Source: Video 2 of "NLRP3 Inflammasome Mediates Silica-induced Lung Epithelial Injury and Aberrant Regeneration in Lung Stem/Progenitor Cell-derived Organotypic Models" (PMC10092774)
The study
The authors grow lung stem/progenitor cells from neonatal C57BL/6 mice as flat air-liquid interface (ALI) cultures or as 3D organoids in Matrigel, and test how silica particles and the NLRP3 inhibitor MCC950 affect the epithelium.

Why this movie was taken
It is part of the basic description of the culture system, checking how the differentiated 2D ALI epithelium functions. It is one light-microscope view with no fluorescent marker described, so colours do not report any molecule. Magnification is given as 400×; the methods describe filming cilia with a 40× objective and a Nikon video camera on day 28 after ALI start, but the legend of this movie does not give the day. No treatment is stated; it is probably an untreated culture. There is no scale bar or printed clock, and the real frame interval is not given.

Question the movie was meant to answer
Is there any movement at the surface of the differentiated culture, of cilia or of material lying on it, and if so where and of what kind?

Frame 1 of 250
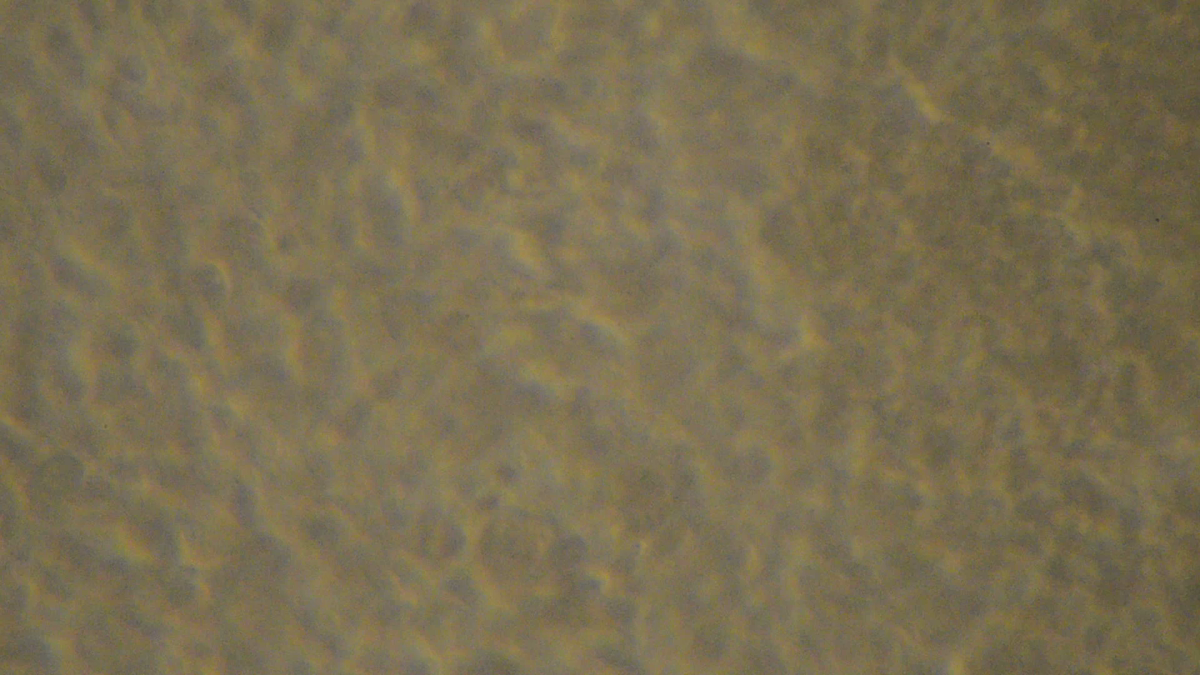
The culture is an airway-like epithelium grown from neonatal mouse lung stem/progenitor cells, fed from below through a porous membrane while its apical face meets air. In other ALI airway cultures, this exposure drives basal or club-like progenitors to become multiciliated and secretory cells. Each multiciliated cell carries many motile cilia, whose dynein motors slide axonemal microtubules using ATP and typically beat about ten times a second or more, pushing thin fluid and mucus along if neighbouring cells share a direction. Whether this culture has reached that functional state is what the movie tests: beating should appear as rapid local flicker fixed to particular cells, whereas transport should carry mucus or shed cells across many cells.

At this moment the epithelium is a continuous, crowded layer with no open gap. Unstained contrast comes from refraction at cell borders and domed apical surfaces, and the uneven, blurred relief suggests a layer of varying height, probably with some mucus or loose rounded cells on top. A few dark, rounded bodies near the middle could be such cells, or simply cell bulges. Individual cilia cannot be resolved, and one still frame cannot show beating, so ciliated cells cannot yet be identified.

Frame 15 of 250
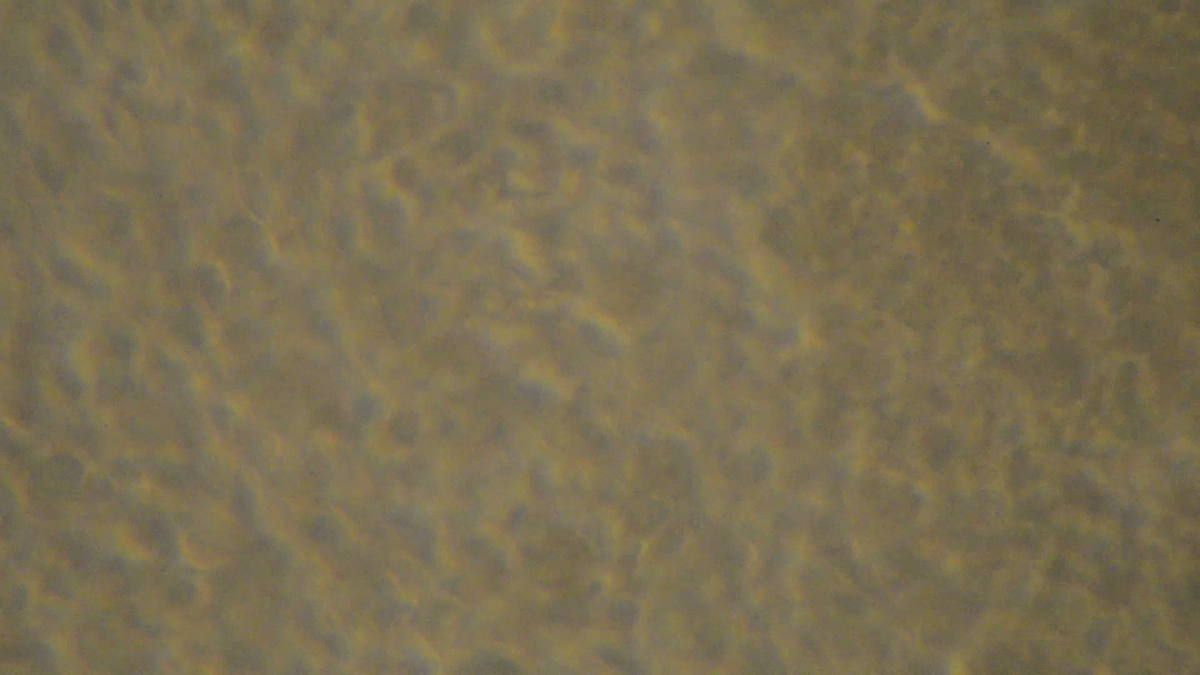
Loose material is gliding across an epithelium that holds still, which points to moving fluid or mucus at the apical surface. The two small dark bodies near the middle shift together toward the right side of the layer, and the one that can be followed throughout covers a little under one cell width; the other fades, probably leaving focus. A larger rounded shape beside them moves the same way, while another body to their left travels mostly downward. Nearby ridges and cell borders stay put, ruling out stage drift. The earlier choice is now settled: the small dark bodies are not fixed cell bulges, and are probably shed cells or mucus-bound debris.

The differing directions suggest local, perhaps curving currents, as patches of imperfectly aligned cilia produce in other ALI cultures. Passive drift of surface liquid could also contribute. No ciliary beating is resolved, so cilia remain the likely but unproven motor.

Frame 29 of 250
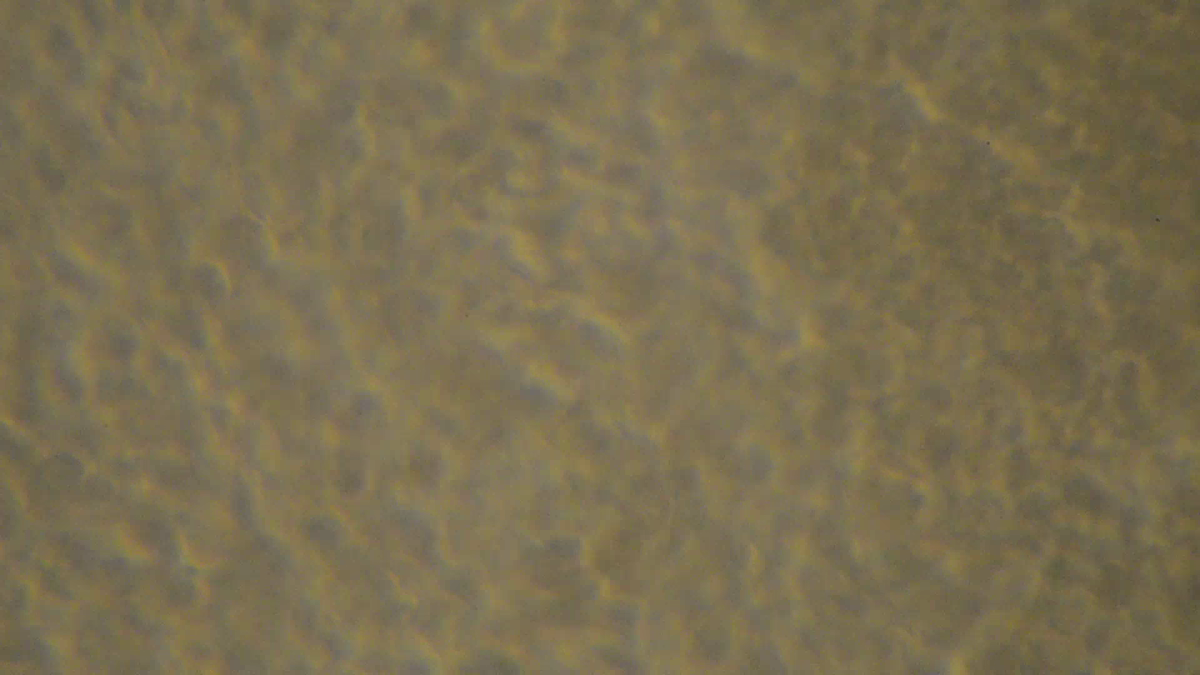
Surface material keeps moving over a stationary epithelium, so the flow is sustained rather than a single jolt. The dark rounded body left of the centre, probably the one that was heading downward earlier, continues mainly downward and slightly rightward by a little more than its own width. It advances in small, similar steps without returning, as expected of a shed cell or mucus clump carried by fluid. A second, fainter body becomes distinct just to its left and drifts downward too. Lower in the layer, the larger rounded body keeps sliding rightward by about half its width while its outline changes, probably because it turns or shifts in depth. Fainter material to the right edges upward. The nearby ridges and cell borders remain fixed throughout.

Bodies descending on the left, passing rightward below and rising on the right suggest one curving current in the apical fluid or mucus. In other ALI cultures, groups of multiciliated cells drive such currents. Settling would mostly change focus rather than carry bodies sideways, but fluid relaxation remains possible, and no individual cell shows clear beating here.

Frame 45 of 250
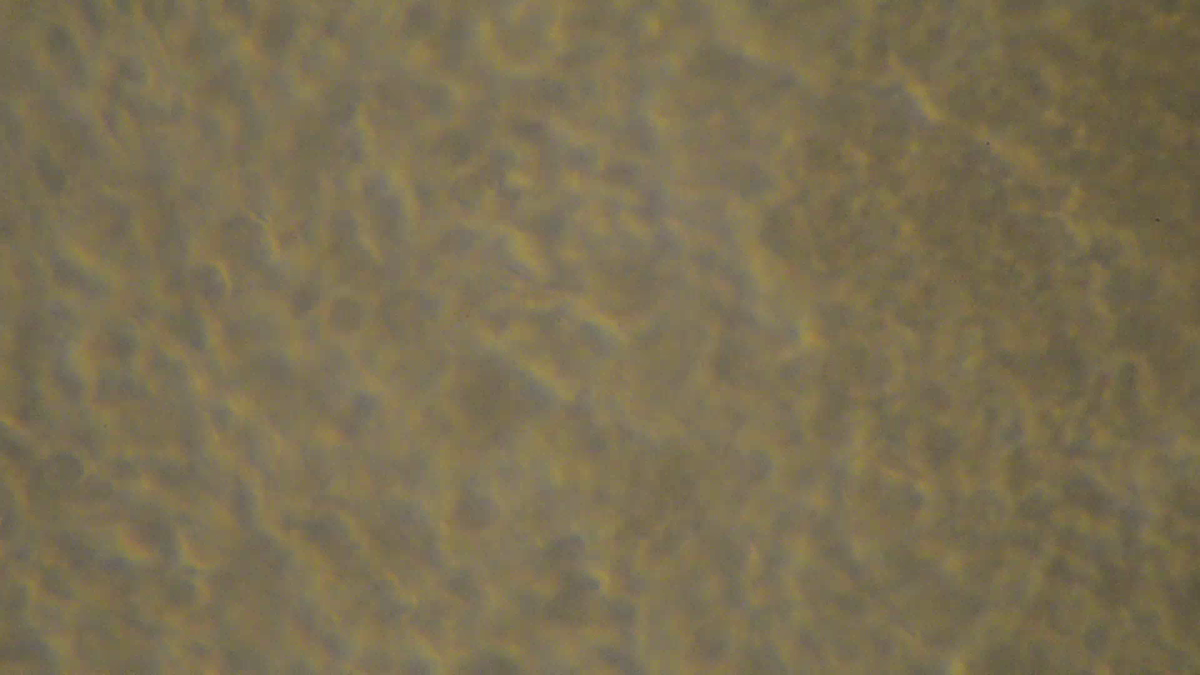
Apical fluid is carrying loose bodies along paths that differ from place to place, and together they bend like one counterclockwise swirl. Left of the centre, a small rounded body, probably a shed cell or mucus clump, moves steadily downward and to the right by slightly more than its own width. The large blurred clump that had been sliding rightward below the centre now swings right and upward by more than its own width. A cluster of rounded bodies at the upper left travels down the left side, and a small body above the centre shifts left. The nearby ridges hold still. Material is therefore moving in opposite directions on opposite sides of the centre, as a rotation requires. In other ALI cultures, multiciliated cells beating along circular paths produce such swirls, but evaporation or meniscus flow could also stir the fluid.

A diffuse dark patch arrives beneath the central ridge. It is a body close to the centre, creeping downward and rightward by about its own width, so the slow material near the middle also follows the turn. No beating is resolved, so the motor remains unproven.

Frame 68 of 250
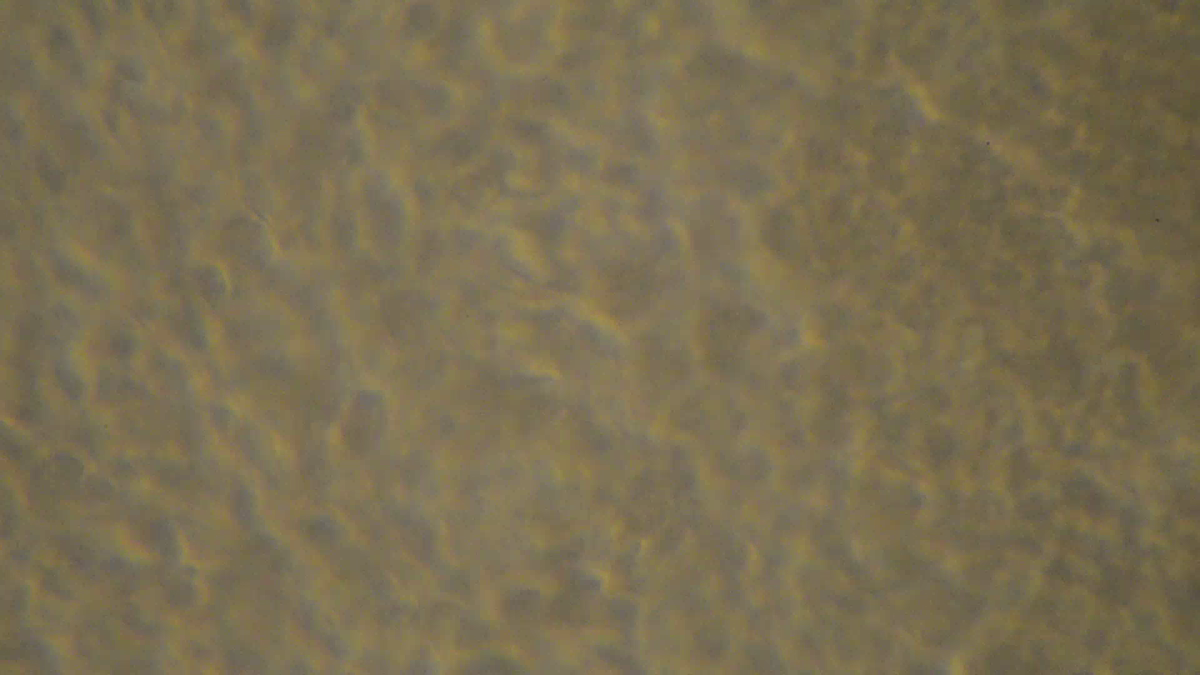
Apical fluid now turns on all four sides of the middle at once, so the swirl no longer rests on one or two paths. The small rounded body below and left of the centre, probably the shed cell or mucus clump followed earlier, travels mainly rightward by well over its own width in even steps, then blurs. On the right, the large clump that came from below moves almost straight upward by more than its own width. Above the centre, a small body slides left and slightly down, while a cluster on the left descends. All four movements belong to one counterclockwise circulation. The large clump has already turned about 110° around the centre since the first frame.

The dark patch beneath the central ridge creeps rightward under it by about one body width, and the ridge changes contrast as it passes. The patch is therefore a body drifting slowly close to the axis, not a surface feature. Other ridges stay fixed. Cilia beating along circular paths could sustain this circulation, as in other ALI cultures, but thermal or evaporative flow remains possible and no beating is resolved.

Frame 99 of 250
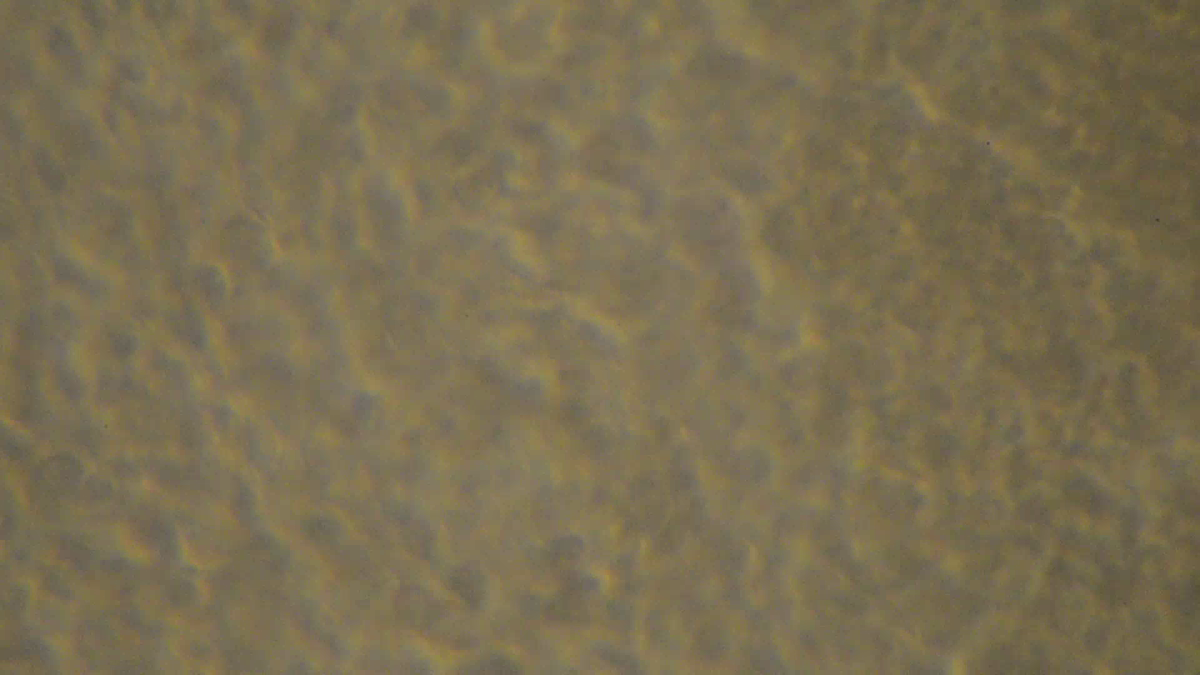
The apical current keeps turning as one swirl, with bodies near the centre and near the rim sweeping similar angles. The broad, blurred clump right of the centre, probably mucus or an out-of-focus shed cell, rises by more than its own width and veers left. Ahead of it, a smaller rounded body that was also rising on the right bends over the top and moves left throughout the interval, so the rising and leftward limbs are joined by one object.

Beneath the central ridge, the dark patch continues its slow path rightward and then upward. It is the same inner body seen there before, so nothing is building up or lodging at that spot. The short ridge beside it changes outline as the body passes. Since the first frame, the inner body, the large clump and a small body between them have each turned about 140°. The mucus therefore seems to rotate almost as one piece, which in human bronchial cultures is how ciliated surfaces carry mucus in swirls (PMC5799192). Ridges nearby stay fixed, so the epithelium itself is not moving. Multiciliated cells remain the probable motor, but no beating is resolved to exclude passive flow.

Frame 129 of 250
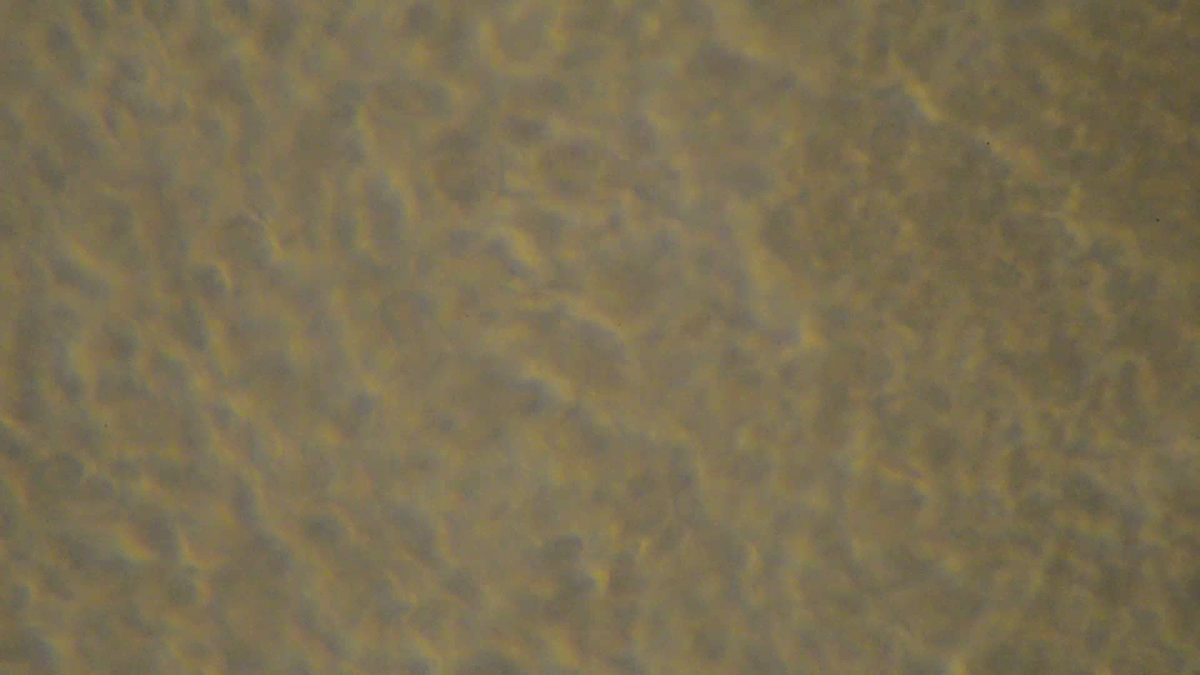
The apical current has now carried one large body through half a turn, so a counterclockwise swirl no longer has to be pieced together from different objects. This clump, probably mucus or shed cells, slid rightward below the centre early on and then rose on the right. It now moves left and slightly upward above the centre by more than its own width, in fairly even steps. A second, smaller body travels left ahead of it and begins to turn down.

The inner body leaves the space beneath the central ridge and starts to rise on the right of the centre, covering a little under its own width. The short ridge there changes outline as the body crosses it, which fits loose material passing over fixed relief. Inner body, large clump and a small body at intermediate distance have all turned about 180° since the first frame. Bodies farther out must move faster to do this, as in a disc of mucus that rotates without shearing much. Such regular rotation suggests continuous driving, probably by multiciliated cells whose beats follow circular paths. Evaporative or thermal flow is a weaker alternative, and no beating is resolved.

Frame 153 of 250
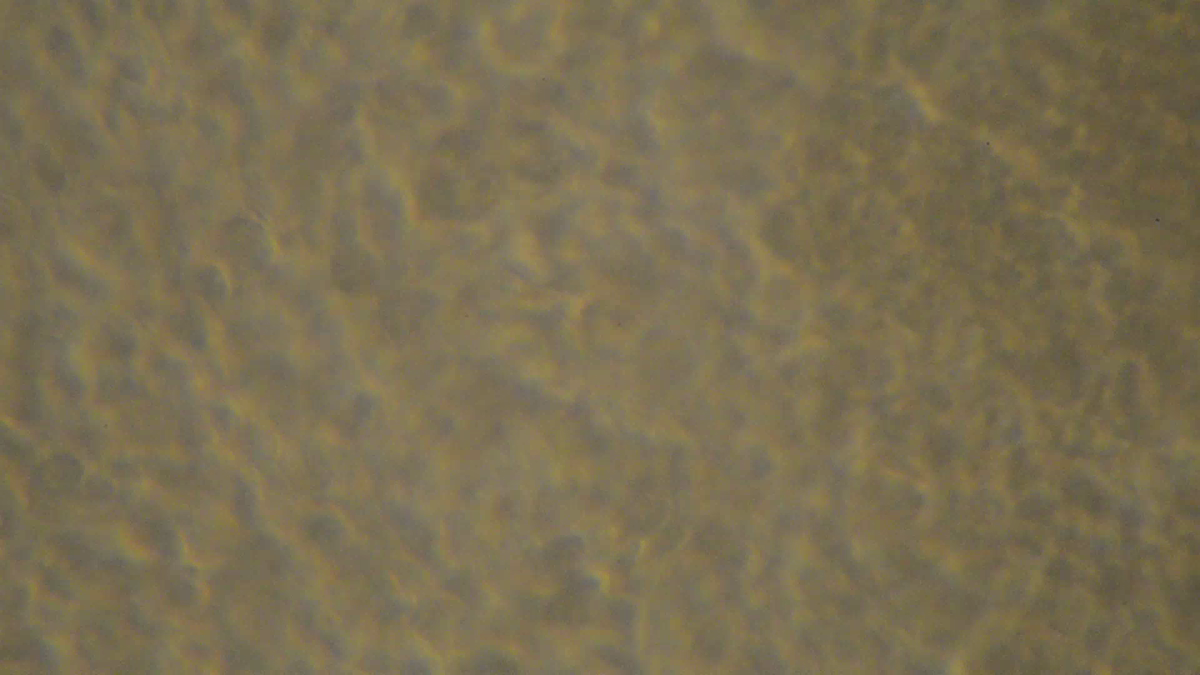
The apical current turns a corner here: material moving left above the centre bends downward, joining the leftward limb to the descent on the left. The leading rounded body, probably a shed cell or mucus clump, curves left and then down by about three of its own widths. The larger clump follows and ends close to where the first began, so successive bodies share one path. That fits a persistent current better than independent sliding. The larger clump has now turned more than 220° around the centre since the first frame.

Closer in, the inner body rises on the right of the centre by about its own width and crosses the short ridge, which changes from a slanting line to a hooked shape while cell borders farther out hold still. The change coincides with the passing body, so it is better explained by loose material altering the view of fixed relief than by the ridge itself bending.

Multiciliated cells beating along circular paths remain the probable driver, but without resolved beating, passive circulation is still possible.

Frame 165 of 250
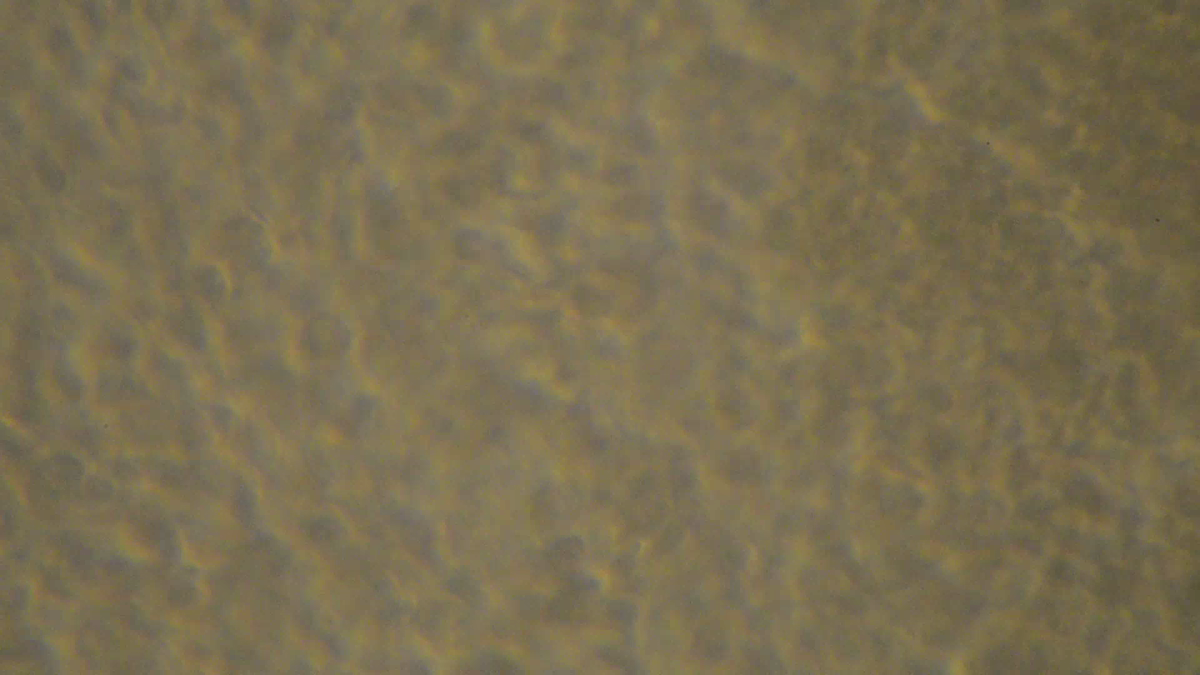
The apical current shows the opposite limbs of the swirl running over the same interval, as they have since early in the movie. On the left, the leading rounded body, probably a shed cell or mucus clump, goes on descending by more than its own width, and the large follower slides left and bends down by roughly half its width or more along the same route. To the right of the centre, a chain of smaller bodies shifts up and left toward the upper limb, and a fainter ring below it rises too.

Near the middle, where any rotating disc moves most slowly, the dark rounded shape beside the ridge is the inner body. It moves up and left by about half its width, and the ridge and the line beneath it change outline as it passes. It has turned about as far around the centre as the large follower, roughly 240–250° since the first frame, so it is carried with the rest rather than held in place. Outlying cell borders hold still. Cilia remain the probable driver, but no beating is resolved.

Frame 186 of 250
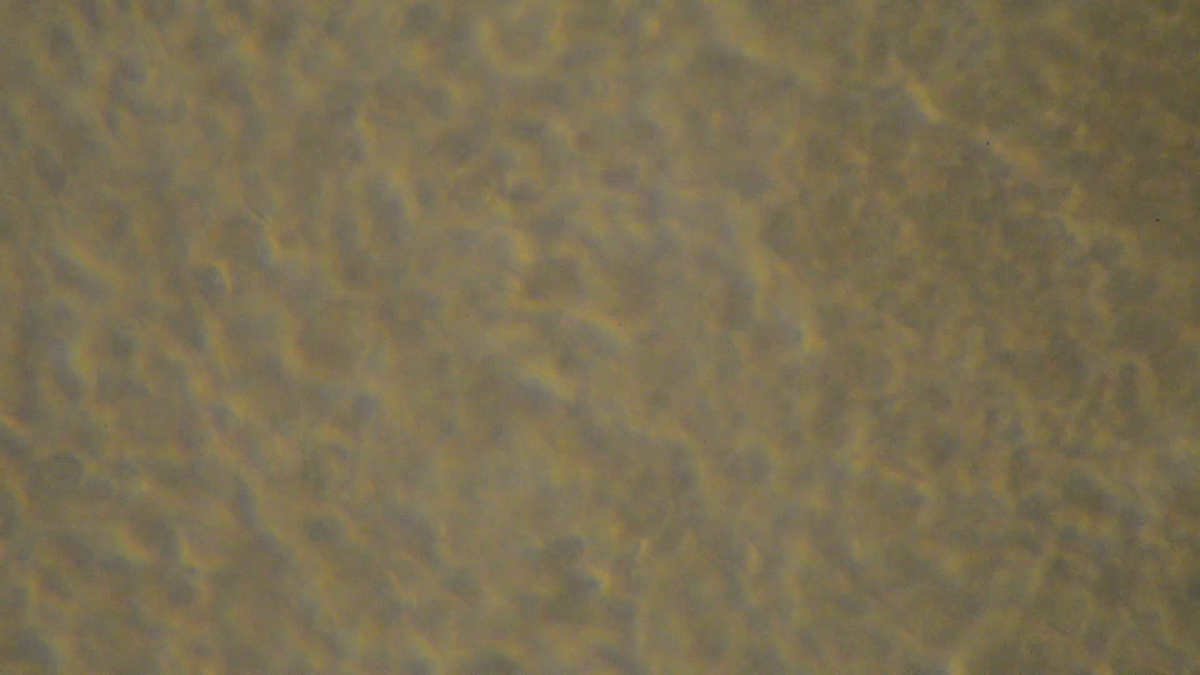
The apical current keeps carrying successive bodies through the same turn, so the left side of the swirl behaves as a lasting flow path. The large follower, probably a mucus clump or group of shed cells, slides left and then bends downward by more than its own width, arriving near where the leader was at the start, though its outline blurs and elongates late on. The leader continues down the left side by about three of its widths, faint but still traceable.

Near the middle, the inner body passes above the centre, moving left by about its own width. As it crosses beside the slanting ridge, the ridge appears to steepen into a hook and the broken line below becomes a smoother arc. The lower ridge and outlying cell borders hold still, so this is not tissue contraction, and the moving body is enough to explain the changed relief. Inner and outer bodies have each turned about 270° since the first frame, so the mucus still rotates nearly as one piece. Sustained ciliary pumping remains probable, but this directed movement contains no resolvable beat.

